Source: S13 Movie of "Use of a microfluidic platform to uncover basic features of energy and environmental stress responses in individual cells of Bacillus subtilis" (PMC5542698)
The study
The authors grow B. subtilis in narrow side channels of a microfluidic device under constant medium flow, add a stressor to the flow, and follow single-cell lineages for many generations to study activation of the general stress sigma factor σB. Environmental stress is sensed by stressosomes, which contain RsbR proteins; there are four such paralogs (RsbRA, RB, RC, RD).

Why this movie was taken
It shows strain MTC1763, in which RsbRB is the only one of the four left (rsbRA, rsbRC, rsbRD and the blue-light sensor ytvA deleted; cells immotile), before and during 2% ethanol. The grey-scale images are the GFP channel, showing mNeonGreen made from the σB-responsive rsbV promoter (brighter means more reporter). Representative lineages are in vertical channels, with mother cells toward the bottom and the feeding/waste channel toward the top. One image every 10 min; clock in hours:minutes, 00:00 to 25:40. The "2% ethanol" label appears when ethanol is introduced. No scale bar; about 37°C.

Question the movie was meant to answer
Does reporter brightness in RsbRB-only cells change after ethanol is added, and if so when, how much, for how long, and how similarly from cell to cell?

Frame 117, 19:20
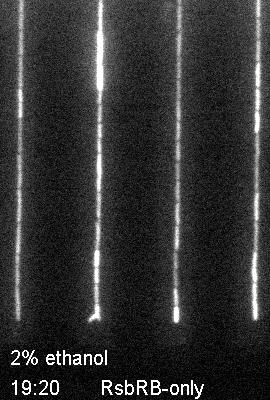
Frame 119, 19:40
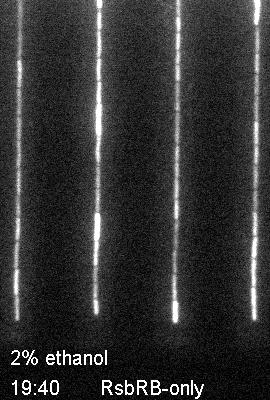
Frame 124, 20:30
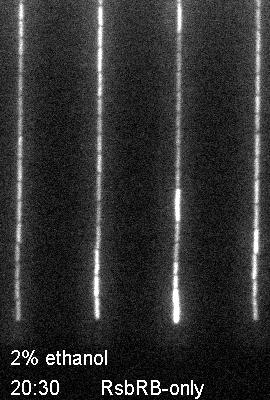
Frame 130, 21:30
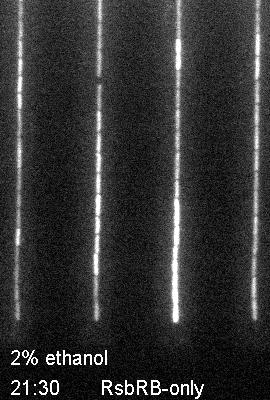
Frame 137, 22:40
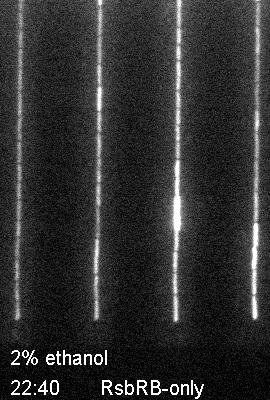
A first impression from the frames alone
A nearly three-hour heritable σB-on episode that ends with close relatives splitting in opposite directions. Seen: the mother end is intense by 19:20, and a block there stays saturated through about five doublings until about 22:00. Most progeny then fade to moderate, while one descendant becomes perhaps the brightest cell in the movie from 22:20 and yields an intense group by 23:10. Many other pulses fade within an hour. Established: a stable reporter is halved at each doubling, so hours at saturation need continued synthesis, and σB drives its own operon. Inference: feedback may give metastable memory across divisions, with decay or re-amplification decided separately in sister cells.

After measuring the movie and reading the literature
Stress gene stays on for five cell doublings
In one of four bacterial lineages a stress gene stayed strongly on for about three hours and five cell doublings, and one descendant then flared up as its relatives faded, but a single such event fits the random pulsing the authors already describe and does not show inherited memory.

What happens. In one of four RsbRB-only lineages the mother cell turns on about frame 114, 9.7 hours after the ethanol label, and stays above 1.6 times the channel median for 190 minutes. Her progeny form a growing bright block. Cells stretch 1.245-fold per frame, so frames 117 to 133 cover about five doublings, in line with the paper's division times. Dilution would halve a stable reporter each doubling, so synthesis continued. That part of the first reading stands.

One event or several? The cores are clipped, so I measured unsaturated flanks. Growth-corrected activity has maxima at frames 117 and 123 with a dip to about half between them. The test of that dip is not decisive. One constant event with the measured noise produces a trough this deep in 4.5% of simulations and two or more humps in 15.8%; only 2 of 10 episodes in this movie have two humps. I therefore do not claim hidden pulses. Activity is low by frame 132.

The descendant. A cell one to two positions above the mother at frames 130-132 rises in flank signal from 88 to 138 between frames 134 and 136, while cells below fall from 52 to 45. It keeps growing, then fades. This is one divergence between close relatives, not shown to be exact sisters.

Memory? The results conflict. Already bright cell-sized bins fire more often 20 minutes later (39/244 versus 211/2,248), but bin-frames are not independent, bright cells are noisier and one file reverses the trend. Adjacent bins correlate weakly (0.17), more than distant ones, though a cell can span two bins. Activity along lineages shows almost no correlation from 30 minutes on. No feedback mutant was imaged, so mechanism is untested.

Elsewhere. Mother-end episodes of 100 minutes or more occur in 7 of 8 RsbRC-only, 2 of 5 RsbRD-only, 2 of 8 RsbRA-only and 1 of 7 wild-type mothers, and in none of 4 ΔrsbU mothers. The descendant split was not looked for there.

In print. The authors describe stochastic, repeated activation that often outlasts a cell cycle and show its spread. A follow-up reports repeated stochastic peaks in the same strain and never long activity. Modelling favours negative feedback.

Conclusion. Observation confirmed; memory cannot be told from chance. Ordinary stochastic activation is most likely (about 75%). What is new is one lineage-level example.

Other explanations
1. Feedback-based metastable memory with separate decisions in relatives (first reader). For: synthesis continues over about five doublings; weak re-firing excess; adjacent bins correlate in activity (0.17, n=2,492) more than bins two or more cells apart (−0.09 to 0.06) or other channels (−0.01 to 0.11), so the reader's 'no higher than unrelated' refuter did not come out. But one cell can span two 17-px bins, so this is not a clean sister test. Against: activity autocorrelation near zero from 30 min; a model finds σB in an ultrasensitive negative-feedback regime near steady state; work on the same strains 'never observed long durations of σB activity at the single-cell level'. The needed test, a feedback-free σB operon, cannot be run here. About 10-12%.

2. One long fluctuation of the upstream signal, without memory in the σB operon. For: activity never returns to baseline between humps and the constant-event null is only marginally rejected. It is included above as one of two unresolved forms of stochastic activation.

3. Imaging, crowding, growth-arrest or death artefact. For: authors warn that death and crowding give spurious peaks, and this file is crowded near frames 82-84 and bent from about 150. Against: normal growth and a straight file over frames 113-145, steady background. About 5%; clipping does flatten the plateau.

Remaining probability: unidentified causes.

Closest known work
Nearest opened: PMC5542698 (source) - same movie and strain, stochastic activation outlasting a cell cycle, mother traces only. PMC9765535 (opened in passages) - same RsbRB-only strain in 2% ethanol, 'stochastic, repeated response peaks', states that long σB activity in single cells was never seen. What is left as new: one lineage-level example of a five-doubling episode followed by divergence of a descendant from near relatives; no new mechanism.

PMC10431680 (opened in passages): treats σB pulses as rarely over 1 h. This fits if the plateau is several pulses and conflicts if it is one. PMC5207722 (opened in passages): model, negative feedback as the basis of pulsing. PMC6297224 (opened in passages): multi-generation RpoS pulses in E. coli with slowed growth; growth is not slowed here. PMC7031267 (opened in passages): σB pulses in biofilms, no lineage data in the passages. PMC8287880: abstract only. PMC4100694: not in the open collection, unread.

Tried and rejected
Withdrawn: my earlier reading that the plateau clearly hides several pulses. The null test makes two humps marginal (4.5% on depth, 15.8% on count) and the third hump fails the criterion. A check's episode count missed the obvious main-movie episode (bad bottom rows) and is discarded for a check. The PSF-fit dip at frames 126-127 is nearly absent in the ±2 px flank. Flow fits at frames 126-127 (1.08) are unreliable in the clipped block. Bin correlations are only a stand-in for sister correlations, since cells were not segmented inside clipped blocks. Growth arrest, focus and illumination changes were checked and not seen. Not possible here: raw unsaturated images and a feedback-free strain.

